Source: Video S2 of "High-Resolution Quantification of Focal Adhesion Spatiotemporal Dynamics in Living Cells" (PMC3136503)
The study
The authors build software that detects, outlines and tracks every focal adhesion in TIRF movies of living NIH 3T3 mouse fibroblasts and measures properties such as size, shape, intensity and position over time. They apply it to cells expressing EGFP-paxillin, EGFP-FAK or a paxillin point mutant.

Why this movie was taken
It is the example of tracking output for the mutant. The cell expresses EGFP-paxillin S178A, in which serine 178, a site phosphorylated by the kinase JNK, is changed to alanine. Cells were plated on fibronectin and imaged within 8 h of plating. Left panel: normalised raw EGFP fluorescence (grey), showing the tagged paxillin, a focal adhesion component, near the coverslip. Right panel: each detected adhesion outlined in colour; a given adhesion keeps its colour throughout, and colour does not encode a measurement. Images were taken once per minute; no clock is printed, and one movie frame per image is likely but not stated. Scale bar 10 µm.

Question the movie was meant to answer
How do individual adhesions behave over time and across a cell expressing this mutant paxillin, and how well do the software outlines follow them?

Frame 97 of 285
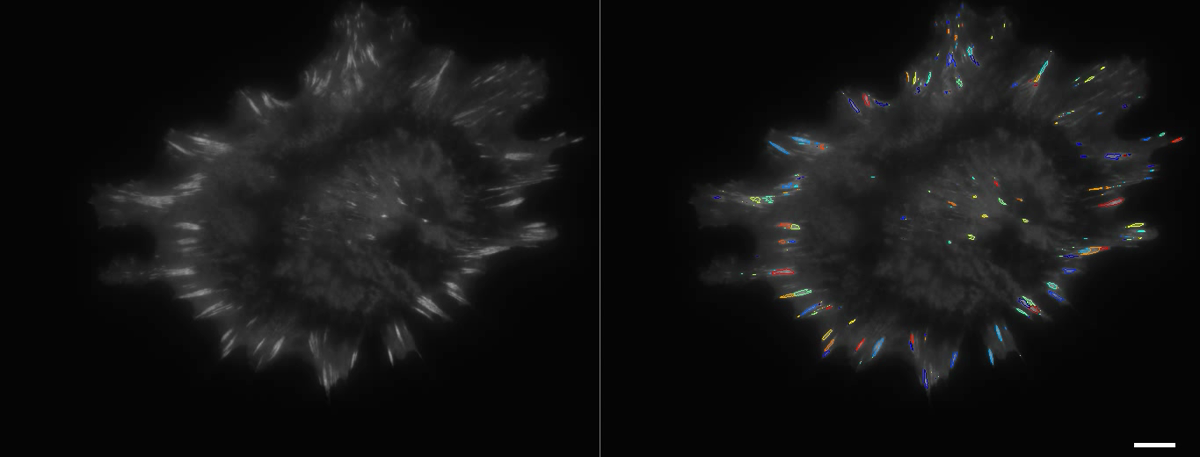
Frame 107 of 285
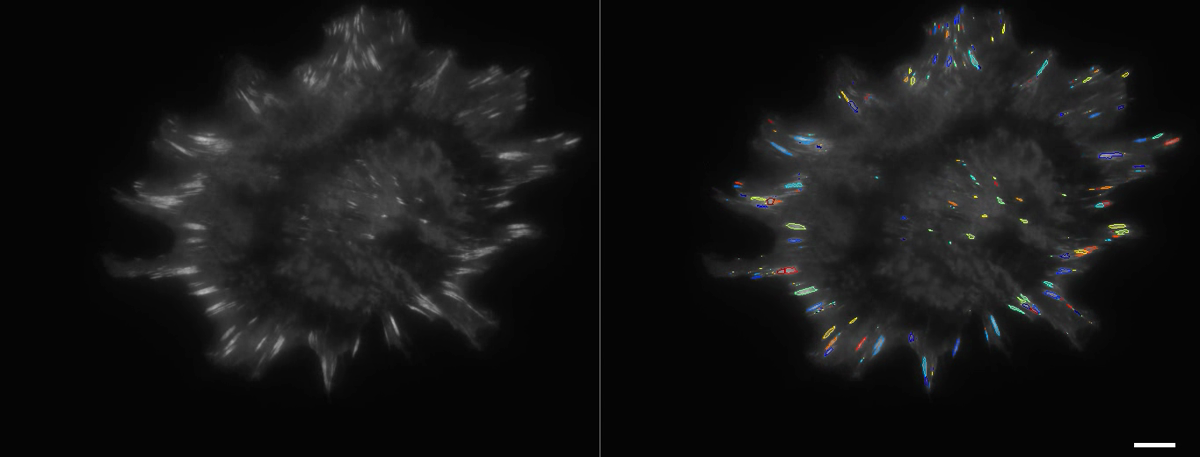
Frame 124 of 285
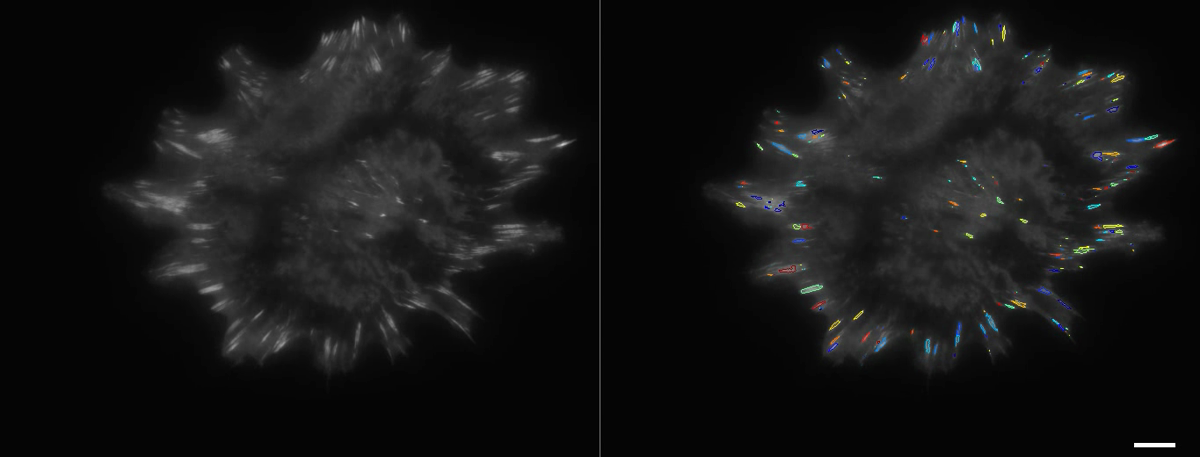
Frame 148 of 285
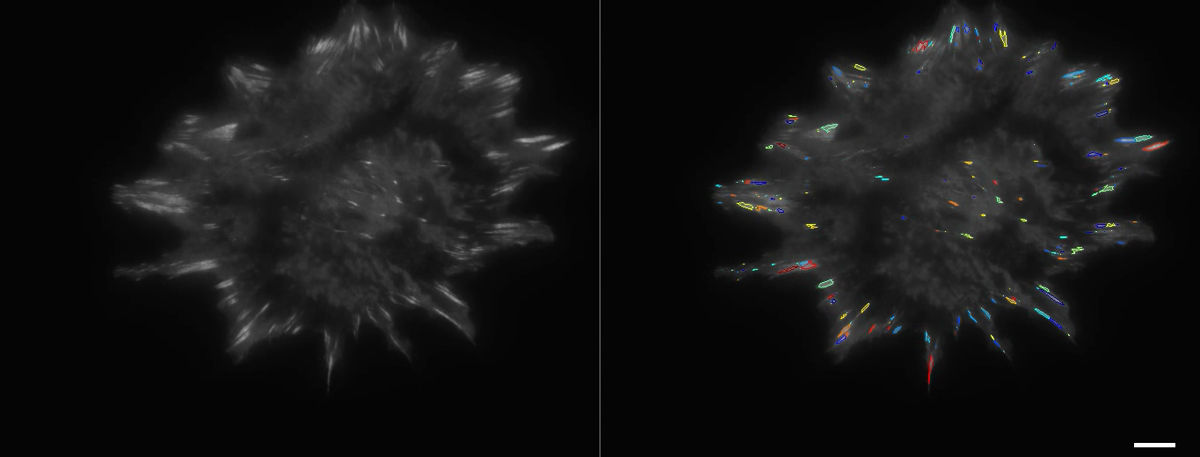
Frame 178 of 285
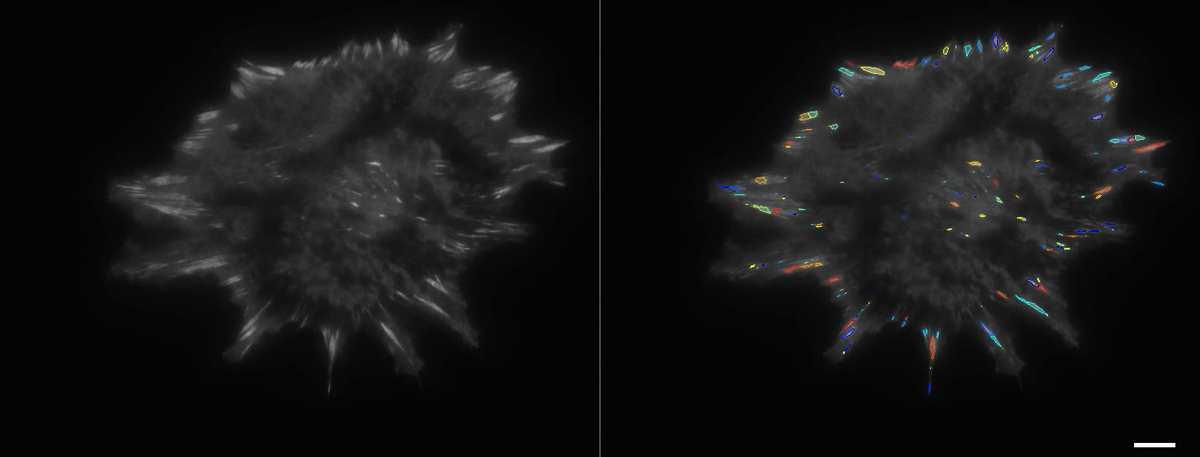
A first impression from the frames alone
The dark ring around the cell centre opens on one side as a smooth oval domain appears. At the start a dark annulus separates the mottled central paxillin zone from the peripheral adhesions on nearly all sides. From about frame 97–106 a smooth, brighter band fills the upper-left part. By about frames 163–220 this sector holds a smooth oval area roughly 30 µm long with a brighter rim, while the dark arc persists at the upper right (seen). The notes do not mention this structure. TIRF reports proximity as well as protein amount, so possible causes are ventral membrane settling onto the glass, the nucleus or thick cytoplasm pressing down, or a reorganised circumferential actin arc that had held the membrane up or excluded cytosol (inference). It is an internal reorganisation on the same side where the margin later loses its lobes.

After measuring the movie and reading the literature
Dark ring narrows locally, then a patch persists
In one mutant-paxillin fibroblast, the dark band around the cell centre lost its outer half on one side over about 25 frames (probably minutes), leaving a stable, evenly glowing patch whose cause, perhaps cell membrane lying closer to the glass, was not tested.

What this report cannot settle comes first: whether the glowing patch is membrane nearer the glass, a change in paxillin content, or a nucleus. That needs membrane TIRF, actin or nuclear images, and none exists.

The cell has the fried-egg layout of a spread fibroblast: a mottled centre, a dark band, and a lobed lamella carrying the adhesions. The first reader saw the band open in the upper left as a smooth oval appeared. In this one cell the brightening is real. Measured against the centre, so that brightness jumps at frames 59-97 cancel, the future oval rises from 0.65 to 0.885 and stays there. Many boxes inside it reach their midpoint between frames 92 and 104. The upper-right band does not follow. The box had already crept up from 0.44 to 0.62 over frames 10-60, and another smooth disc existed on the left from the start, so this was not a wholly isolated event.

The description needs correcting. The band's outer half brightens while its inner half remains. The oval is a patch of about 27 x 19 um between a bright crescent and the margin adhesions, not a rimmed body. Part of it is newly covered glass, since that margin moved out 7-11 um.

My preferred reading, at about even odds, is that this piece of lamella settled towards the glass. A rearranged actin arc is the main rival and could be its cause; a nucleus is less likely but not excluded. Evidence against a spreading-driven cause is direct: across angles, filling does not go with edge advance in either cell (r 0.11 and -0.29), and the neighbouring 150-180 degree sector advanced 5.4 um without filling.

The wild-type cell shows a stronger filling on its right, 0.63 to 0.98 over frames 5-45, with its edge still or drifting inward. The mutation is therefore not required. That side later retracts, and filling goes with later retraction there (r -0.67, p 0.028), but not in the mutant (r -0.03, p 0.90): 1 of 2 cells, with windows chosen after looking. The FAK movie has no deep band and is a poor control.

The source paper analyses adhesions; its Figure 2A shows the band without comment, and its membrane marker was imaged in epifluorescence for edge finding. The nearest paper opened describes rear-first polarisation and mass redistribution in spreading fibroblasts. What is left as new is a description of local ring narrowing in one cell, which fits known lamellar remodelling.

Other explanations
(a) Reorganised circumferential actin: an arc moves or dissolves and cytosolic paxillin enters, with or without height change. About 30%. For: the crescent parallels the ring; thin streaks lie on its inner side from about frame 140; the wild-type filled sector shows concentric stripes. Against: no actin image, so untested; it may also be the cause of the favoured reading.
(b) Nucleus or thick cytoplasm pressing down. About 12%. For: oval outline, persistence; the left smooth disc could equally be an organelle. Against: 27 x 19 um is large for a 3T3 nucleus (established knowledge, though this cell is very large), outer boundary is the margin adhesions, it brightened in place and partly covers newly spread area. Untested without a nuclear dye; not excluded.
(c) Normalisation, focus or illumination. Under 5%: brightness steps exist at frames 85-97, but the upper-right and left ring do not follow.
(d) Mutant-specific effect. Unlikely: 1 of 1 wild-type cells fills a ring sector too; two cells cannot compare rates.

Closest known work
Nearest opened: PMC7463699 (passages), phase imaging of spreading Rat2 fibroblasts; says spontaneous polarisation is mostly initiated by forming the rear, and that cell mass and nucleus shift rearward. Same: spread fibroblasts reorganising from radial symmetry. Different: dry mass, not TIRF; the passages read describe no dark ring or local filling.
PMC8834639 (opened in passages): basal actin arches rise by about 56 nm. Same: basal structures vary in height. Different: fixed cells, and basal membrane height did not change under ROCK-pathway drugs, which gives no support to contractility setting membrane height.
Abstract openings only: PMC4714978 (arcs flow centripetally and fuse), PMC6432717 (actin symmetry breaking in fibroblasts).
Left as new: only the description of a partial, local narrowing of a TIRF-dark paxillin ring, in one cell, with a related filling in another. I found none in print, from searches of open titles and abstracts only.

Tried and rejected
Absolute intensity over time: rejected because of whole-image jumps at frames 85-97. Ring minimum by angle in the lower right: unreliable where the margin reaches the ring. Four-frame patch tracking to ask whether the oval slid in like a nucleus: near-zero displacement in every box including the controls; no moving positive control was run, so this null does not count. Texture correlation was partly shared with frames before the event (0.37-0.39 at frames 70-80); outside the cell it was mostly -0.04 to 0.22 but 0.54-0.60 at frames 120 and 160, so some fixed or compression pattern contributes. 'Filling follows edge advance' failed across angles in both cells, and 'filling predicts retraction' failed in the mutant. Adhesion fraction at the wild-type margin was noisy: it fell in the retracting sector but also at 60-120 deg.

